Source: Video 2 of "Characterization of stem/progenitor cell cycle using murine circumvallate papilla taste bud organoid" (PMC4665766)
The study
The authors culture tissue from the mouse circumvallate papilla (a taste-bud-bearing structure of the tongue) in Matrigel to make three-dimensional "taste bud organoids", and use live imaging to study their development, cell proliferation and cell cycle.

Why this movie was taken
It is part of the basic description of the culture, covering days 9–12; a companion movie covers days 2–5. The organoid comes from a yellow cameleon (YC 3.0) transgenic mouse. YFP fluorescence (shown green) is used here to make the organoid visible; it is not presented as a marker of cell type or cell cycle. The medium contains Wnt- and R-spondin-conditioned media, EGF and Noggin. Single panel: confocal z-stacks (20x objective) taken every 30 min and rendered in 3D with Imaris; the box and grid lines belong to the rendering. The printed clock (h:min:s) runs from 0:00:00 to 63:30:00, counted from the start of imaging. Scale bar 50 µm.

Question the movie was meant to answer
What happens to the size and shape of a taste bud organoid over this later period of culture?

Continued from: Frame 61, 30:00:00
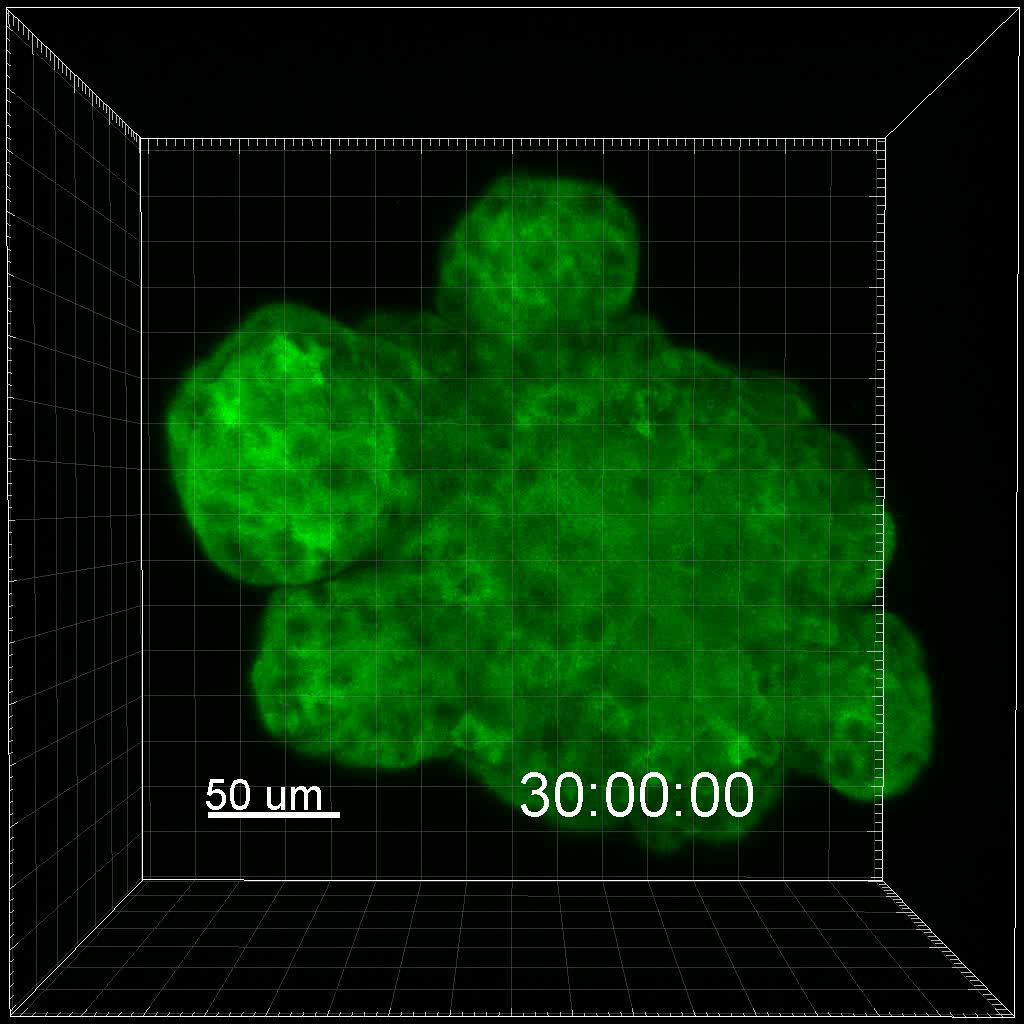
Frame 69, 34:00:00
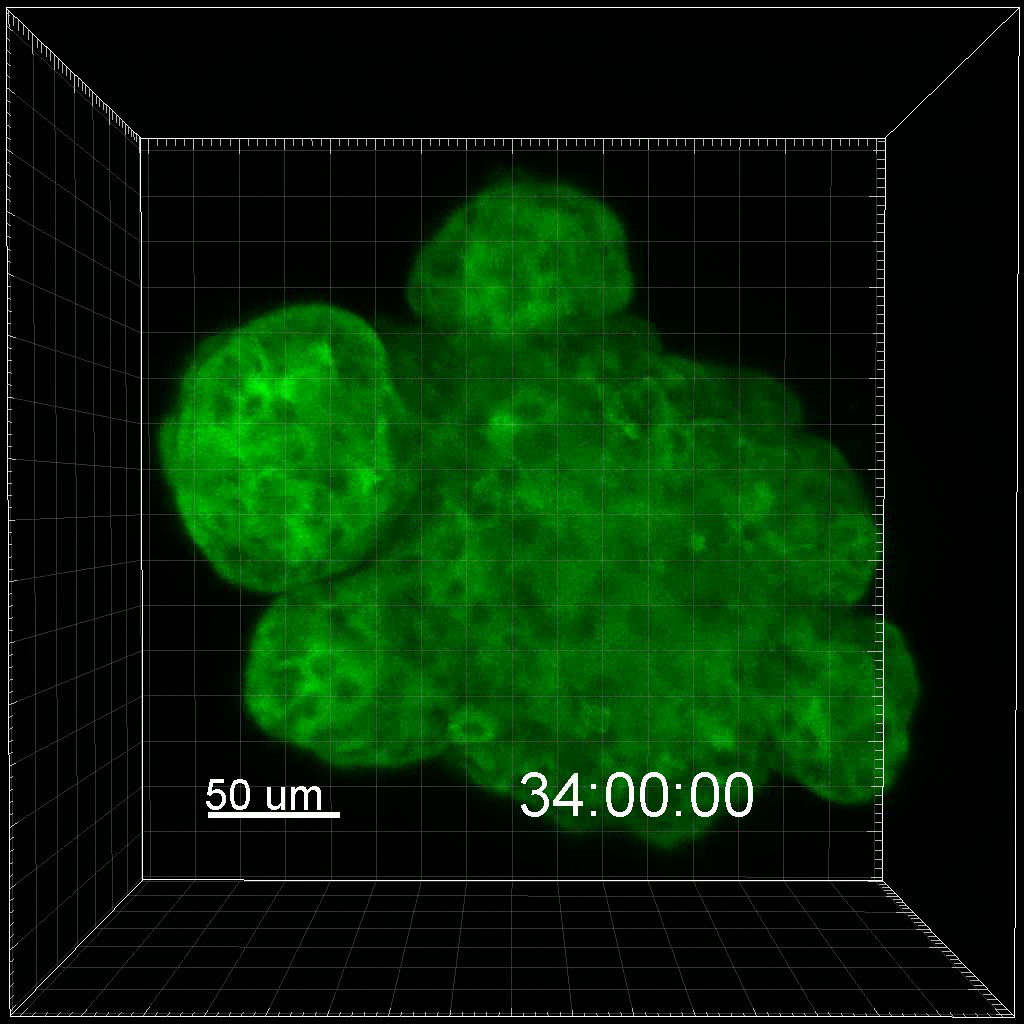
The organoid's outline begins to slip, losing about 2% of its projected area at a width near 290 µm, while reshaping continues lobe by lobe. The uppermost lobe broadens most, from about 77 to 86 µm, almost entirely toward the large side lobe, where its base now overhangs the body. The large lobe gains only about 3 µm in thickness, but its body-facing margin becomes a smooth, sharply outlined curve. Both lobes therefore look more like separate buds, perhaps through local growth and tightening at their bases, though tilting in depth could expose the same edges. The opposite flank draws back about 5–9 µm, so shifting or turning of the whole mass may hide some growth.

Near the lower side lobe's tip, a large dark profile with a bright rim stands out around 32:00–32:30, then shrinks and fades. It could be an enlarged cell, a vacuole or a small transient lumen; no division is resolved.

The lower-margin cell regains a crisp YFP ring, strengthening the case that it survived by turning or reshaping.

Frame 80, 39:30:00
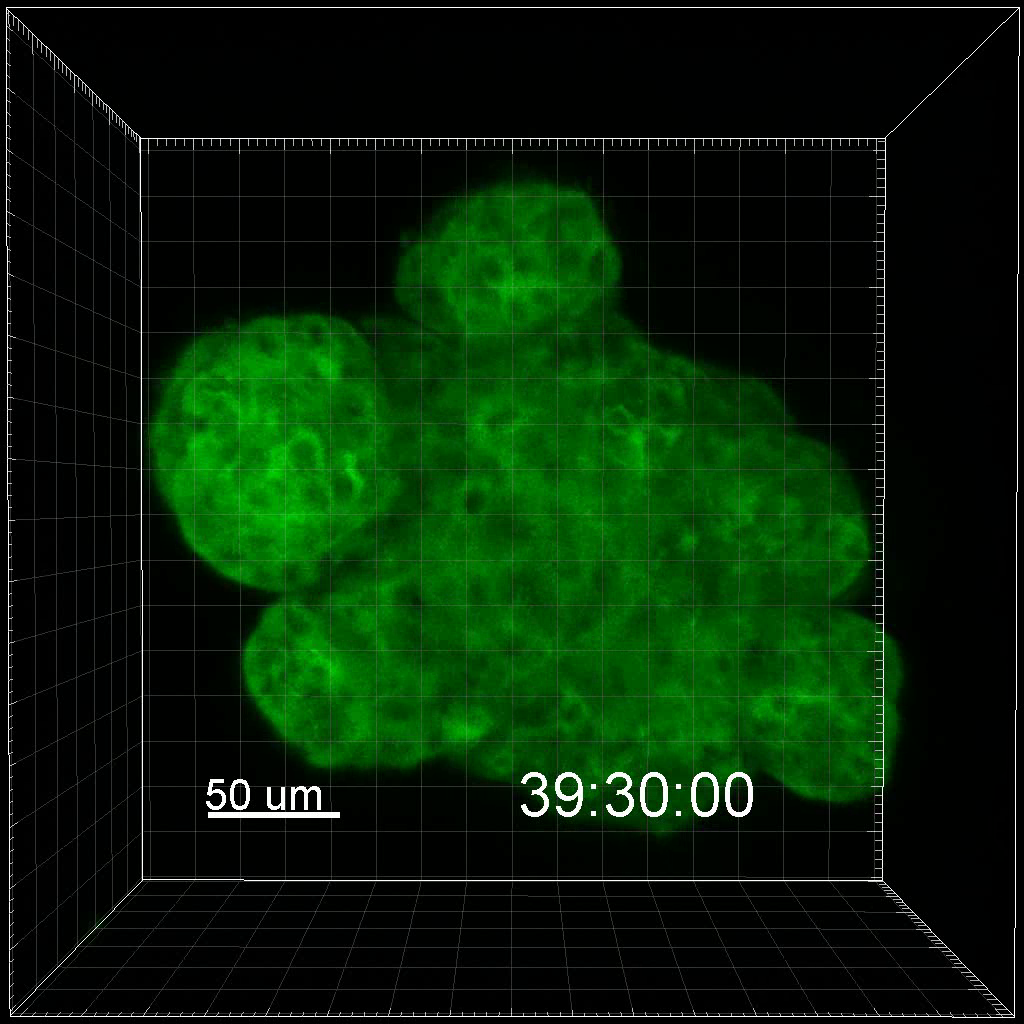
The organoid's outline draws in slowly: its projected area falls about 3%, its height drops from about 257 to 249 µm, and its widest span ends near 287 µm. The uppermost lobe spreads to about 90 µm around 36:00–38:00, then returns to about 85 µm and ends about 5 µm nearer the large side lobe. That lobe's tip advances about 4 µm as the opposite flank draws back about 4–7 µm. This shared direction suggests that the mass is drifting or turning as well as shrinking in outline, so a loss of tissue cannot be inferred.

The large lobe becomes rounder, and its sharp body-facing edge softens after about 36:00. That weakens my earlier suggestion of tightening at its base and favours tilting. The cleft with its lower neighbour persists.

Within the large lobe, a ringed profile about 13 µm wide emerges around 37:00 and lasts to 39:30 beside a bright patch that narrows into a streak. Its persistence makes brief mitotic rounding less likely; an enlarged cell, vacuole or small lumen remains possible. The lower-margin cell again loses its clear ring, consistent with repeated turning or reshaping.

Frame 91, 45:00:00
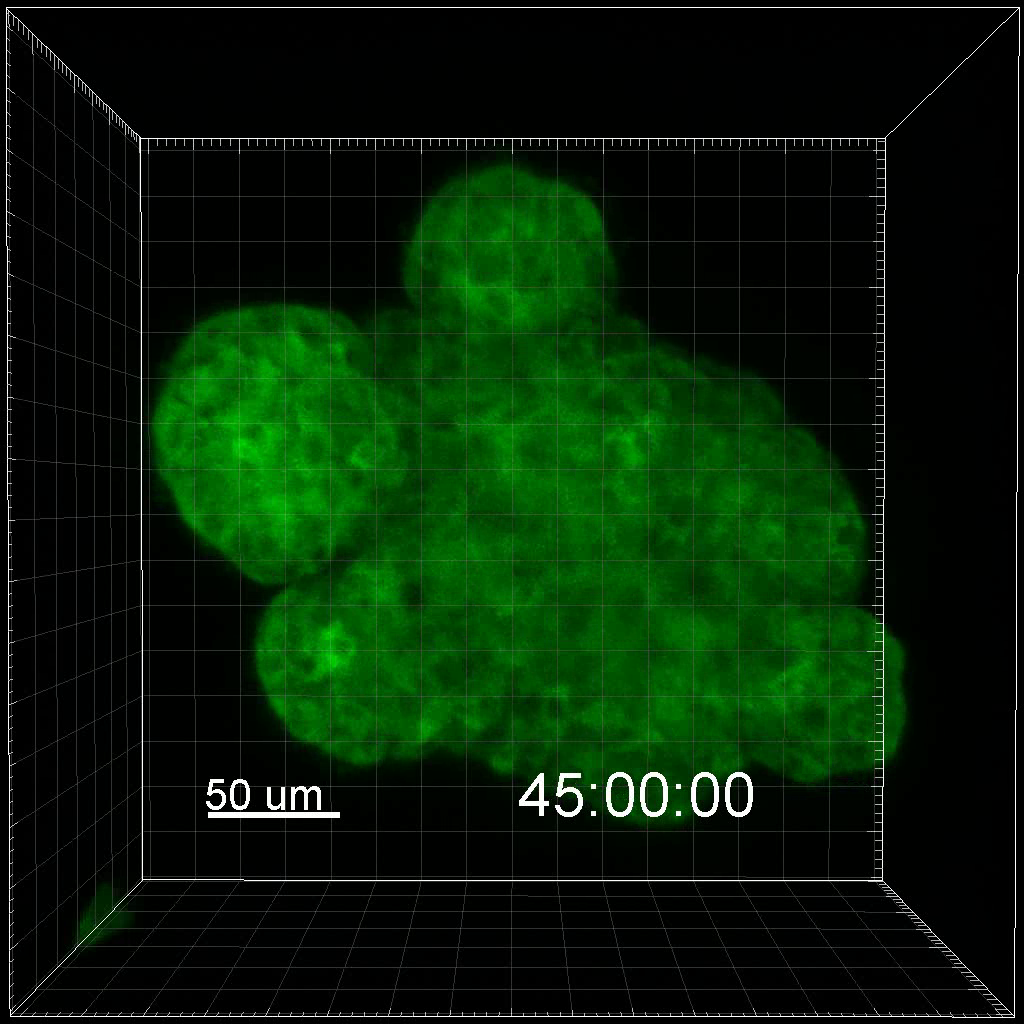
The organoid's outline keeps contracting slowly, by about 2% in projected area, although its widest span holds near 287 µm and its lobes round up. The uppermost lobe loses its side shoulder, narrowing from about 85 to 81 µm as its crown rises about 6 µm, and the lower side lobe's tip draws back about 4 µm into a rounder end. Cortical tension and adhesion probably drive this rounding. However, the large lobe also shifts upward about 3–4 µm and the opposite lower lobe retracts about 7 µm in the same direction, so drift or turning contributes and growth in depth remains hidden.

Inside the lower side lobe, a diffuse bright patch condenses into a streak by 40:30, becomes compact by 43:00, and shows a small dark centre by 44:00 that persists. This could be one cell rounding or turning, or a few cells converging around a tiny lumen; YFP cannot distinguish these. At the base of the same lobe, next to the cleft, a dark gap about 6–8 µm across becomes distinct and stays through 45:00, darker than almost all nearby nuclear profiles. It may be a small lumen, a vacuole or a trapped pocket of matrix. The large lobe's ringed profile fades by about 42:00, and its neighbouring streak becomes a small ring, consistent with continued reshaping or movement in depth.

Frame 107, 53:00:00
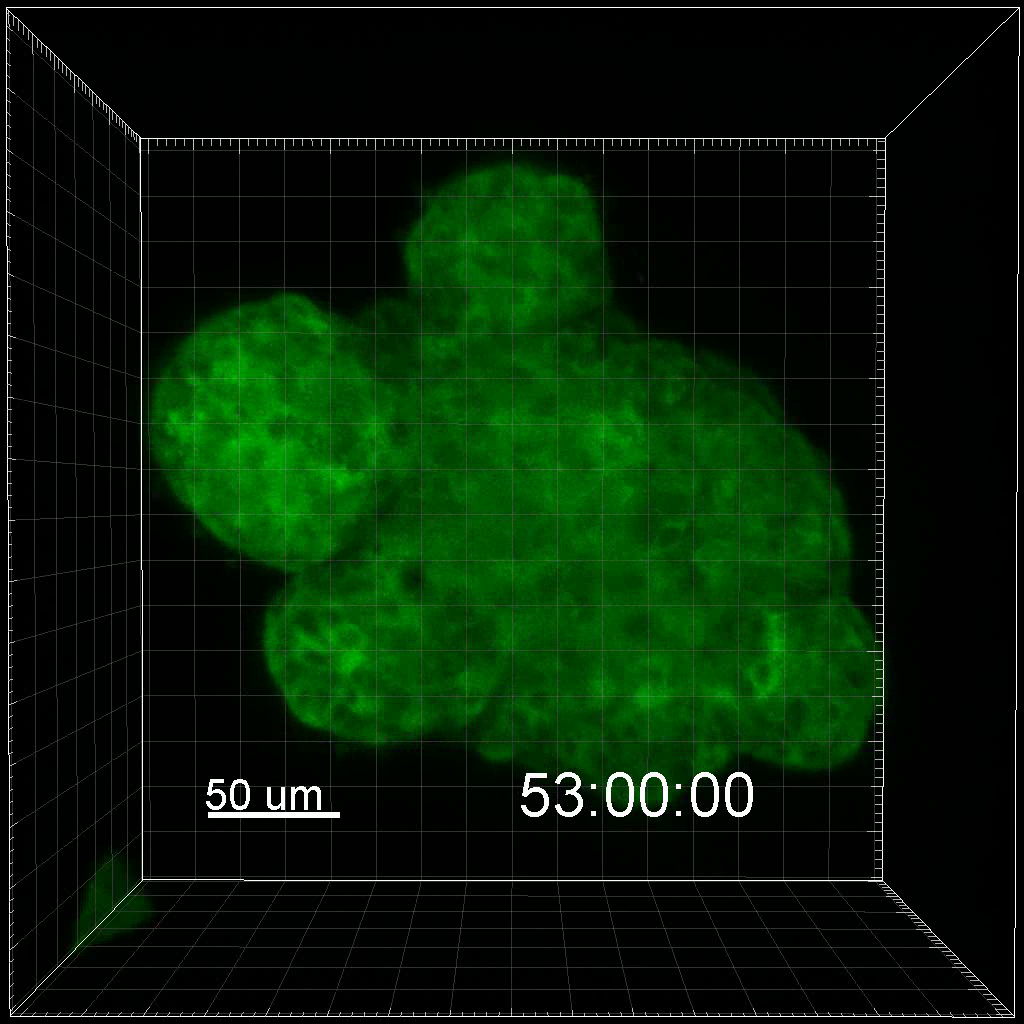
The organoid's outline contracts further while its lobes become more distinct: its projected area falls about 6% in eight hours, and the widest span drops from about 287 to 278 µm, mostly because the far lower lobe draws back about 10 µm. The undersides of both side lobes also rise about 6–8 µm, so drift or turning still contributes, and recession from the viewer would shrink the outline too; true volume loss cannot be claimed. The body's far flank smooths into an even arc, consistent with surface tension, and a notch sharpens where the lower side lobe meets the body beneath it, making that lobe look more like a separate ball.

Inside the lower side lobe, the bright ring opens into a focus with YFP streaks radiating between dark, elongated profiles, clearest by 53:00. This favours several cells converging, as in a rosette, over my earlier single-cell option. Such packing could be a step toward a lumen or a taste-bud-like cluster, but YFP shows neither polarity nor identity. The dark gap at this lobe's base persists, about 8–9 µm across, and moves about 10 µm with the rising tissue, so it is a lasting structure rather than a passing nucleus. In the far lower lobe, a streak lengthens to about 30 µm after 47:30, probably aligned cells or a fold.

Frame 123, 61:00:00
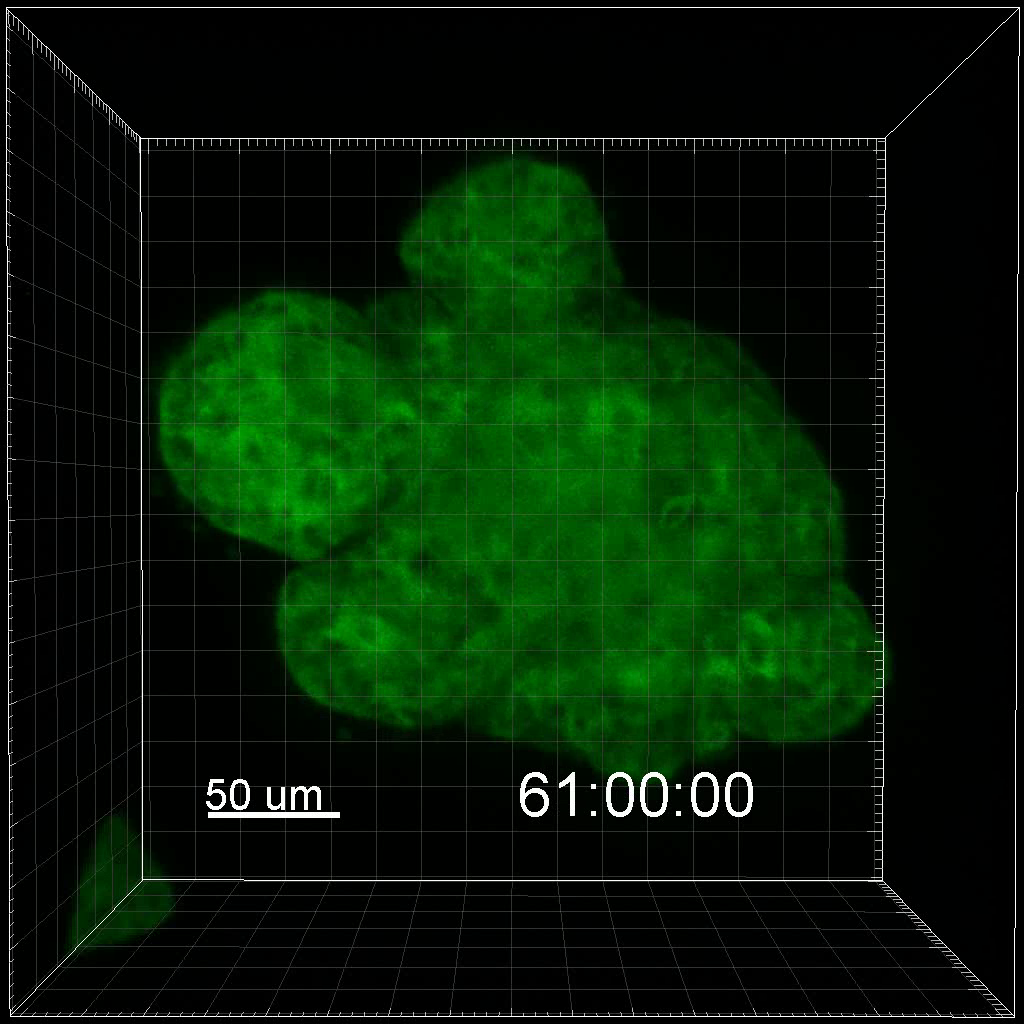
The organoid's outline continues to contract, now mainly in height, from about 244 to 237 µm, while its widest span dips to about 275 µm near 56:00 and recovers to about 278 µm. Both side lobes draw in about 4–5 µm at their tips, and the lower one rises about 6 µm. The notch beneath that lobe fills into a continuous contour, so its separate-ball shape did not last. Its cleft with the large lobe remains. A separate fluorescent tissue fragment advances into view from the lower corner, by about 8 µm sideways and 14 µm upward, whereas the uppermost lobe's crown rises only about 2 µm. Common drift therefore cannot explain all of this movement; the fragment may be a neighbour that grows or shifts, and the organoid must also reshape, turn or recede.

The radial pattern in the lower side lobe persists to about 55:30, then collapses into an oblique patch without opening a lumen. The rosette was therefore transient or turned out of view, which weakens my suggestion of a maturing taste-bud-like cluster. The dark gap at the lobe's base is still present but narrows to about 7 µm. In the far lower lobe, the long streak gives way to a bright rim around a dark centre. Cells there have probably repacked or a fold has turned; YFP cannot distinguish these.

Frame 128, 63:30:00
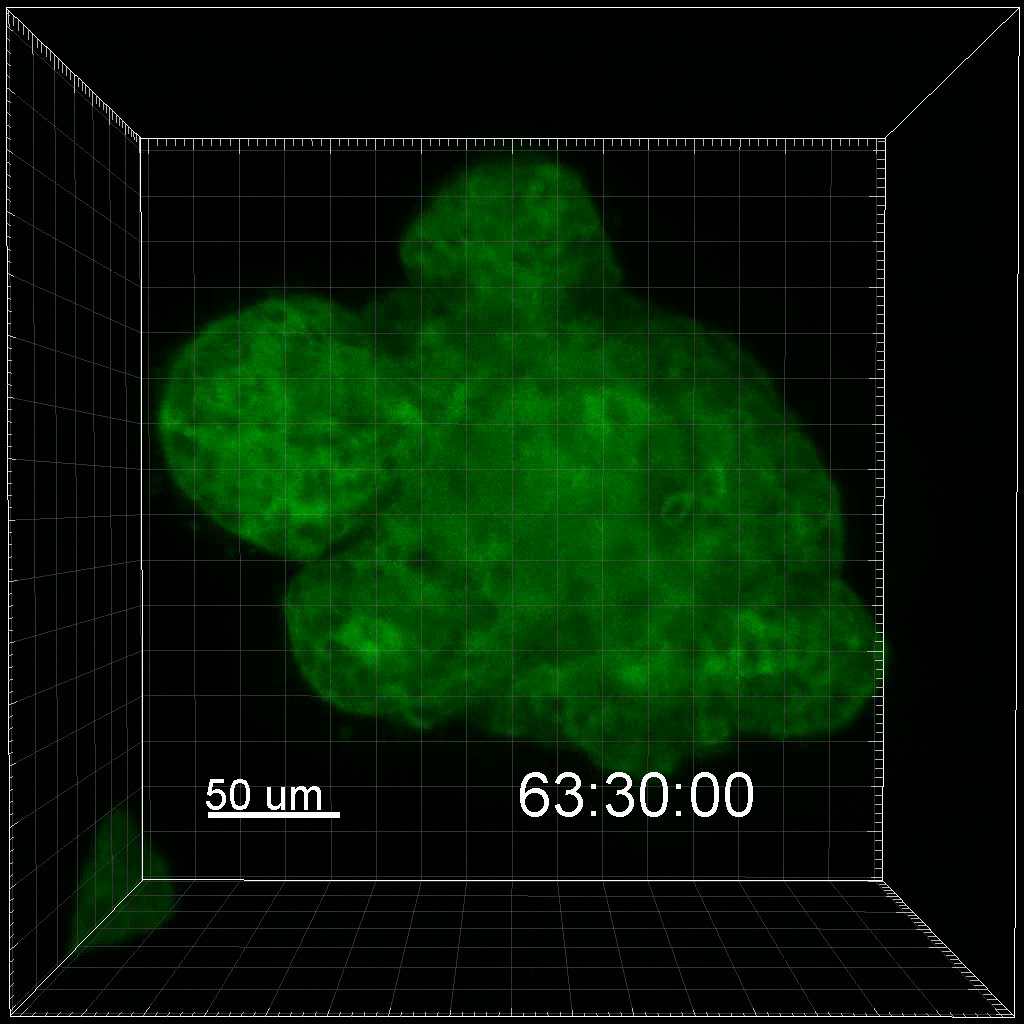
The organoid ends filming still contracting slowly in outline, by about 2% in these 2.5 hours, with its widest span near 277 µm and the uppermost lobe almost unchanged. Reshaping continues mainly in the lower side lobe, whose tip draws in about 3 µm as its outer lower edge flattens, giving a more tapered end. Local tension or cell repacking could do this, as could slight turning. The cleft with the large lobe persists.

Inside the lower side lobe, the oblique patch opens into a bright YFP ring around a dark centre by about 62:00–62:30, then becomes compact again by 63:30. Cells there are still moving or changing shape, but no stable lumen forms at this focus. The far lower lobe's bright rim breaks into patches, so that arrangement was also short-lived.

Across the movie, projected area rose about 40% by 30:00, then fell steadily by about 17%. Early expansion therefore gave way to slow contraction with lobe remodelling. Fewer dividing cells probably ended the expansion: in the study's companion FUCCI2 organoid of the same age, S/G2/M nuclei become scarce as enlargement stops. Cell loss, compaction or movement away from the viewer could explain the later decline, and this movie cannot separate them.

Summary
This organoid is a multilobed epithelium from circumvallate papilla, embedded in Matrigel. Wnt, R-spondin and EGF are expected to sustain progenitor division, while Noggin restrains BMP signalling. Cell addition and enlargement probably drove its expansion, with adhesion and cortical tension rounding its surface, but YFP does not show division, tension or cell identity directly.

The organoid's projected area rose about 40% from 0:00 to 30:00, fastest between about 8:00 and 18:30, as its width grew from about 250 to 295 µm and its height from about 230 to 258 µm. The lobes grew proportionally more: the large side lobe thickened from about 70 to 108 µm by 30:00, and the uppermost lobe broadened from about 53 µm at 8:00 to 86 µm by 34:00. After 30:00 the outline contracted steadily, losing about 17% of its area by 63:30, with width near 277 µm and height near 235 µm. Cells kept repacking and lobes shifted. Drift, turning or recession from the viewer may contribute, so the decline need not mean lost volume. The main lobes persisted, and no large cavity opened.

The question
The organoid grew for about 30 hours, then slowly shrank in outline, and it stayed lobed throughout. Frames at 0:00, 15:30 and 30:00 show the expansion and the conversion of small, uneven lobes into broad, smooth domes. Frames at 30:00, 45:00 and 63:30 show the outline drawing in while the far flank becomes an even arc. It neither became a sphere nor merged its two large side lobes.

Companion movies suggest why growth ended. A 2–5 day organoid enlarges throughout filming. A 9–12 day FUCCI2 organoid enlarges until about 47 hours and then shrinks slightly, while its S/G2/M nuclei become scarce. Other taste organoid cultures also lower cell-cycle genes and express taste receptors at late stages (PMC5479815). Fewer dividing cells therefore probably ended the expansion. However, illumination lowers mitotic cell-cycle transcripts in intestinal organoids (PMC11567556), so an imaging effect cannot be excluded.

The movie answers the question partly. Projected size and outline are clear, but one perspective view cannot give volume, and movement toward or away from the viewer would alter apparent size. One organoid cannot show what is typical.

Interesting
First, the two side lobes press together from about 15:30 but keep a cleft to 63:30. Basement membrane or trapped Matrigel may keep their basal surfaces apart. The boundary's persistence is fairly certain, its cause is not. Laminin and E-cadherin staining, then brief laminin digestion, would test this.

Second, cells in the lower side lobe form a ring by 44:00 and a radial pattern by 53:00, which collapses after 55:30. This could be a transient rosette, an abortive lumen or a structure turning out of view. Separately, a dark gap 6–9 µm wide at this lobe's base lasts from about 40:00 to at least 61:00. It could be a small lumen, a vacuole or trapped matrix. I have low confidence in either identity. Membrane and nuclear reporters, with ZO-1, laminin and KRT8 staining at matched times, could separate these.

Third, YFP brightness reverses between tissues: the body's core is brightest at 0:00, but the large side lobe brightens by about three quarters between 8:00 and 30:00 and becomes about half again as bright as the dimming core. After 30:00 both dim. Uniform bleaching cannot explain the reversal. The lobe may have thickened or swung toward the viewer, and deeper layers may have become harder to image; expression or calcium could also change cameleon YFP. The reversal is clear, its cause uncertain. CFP/YFP ratios, a calcium-insensitive reporter, side views of the stacks and unilluminated controls would help.

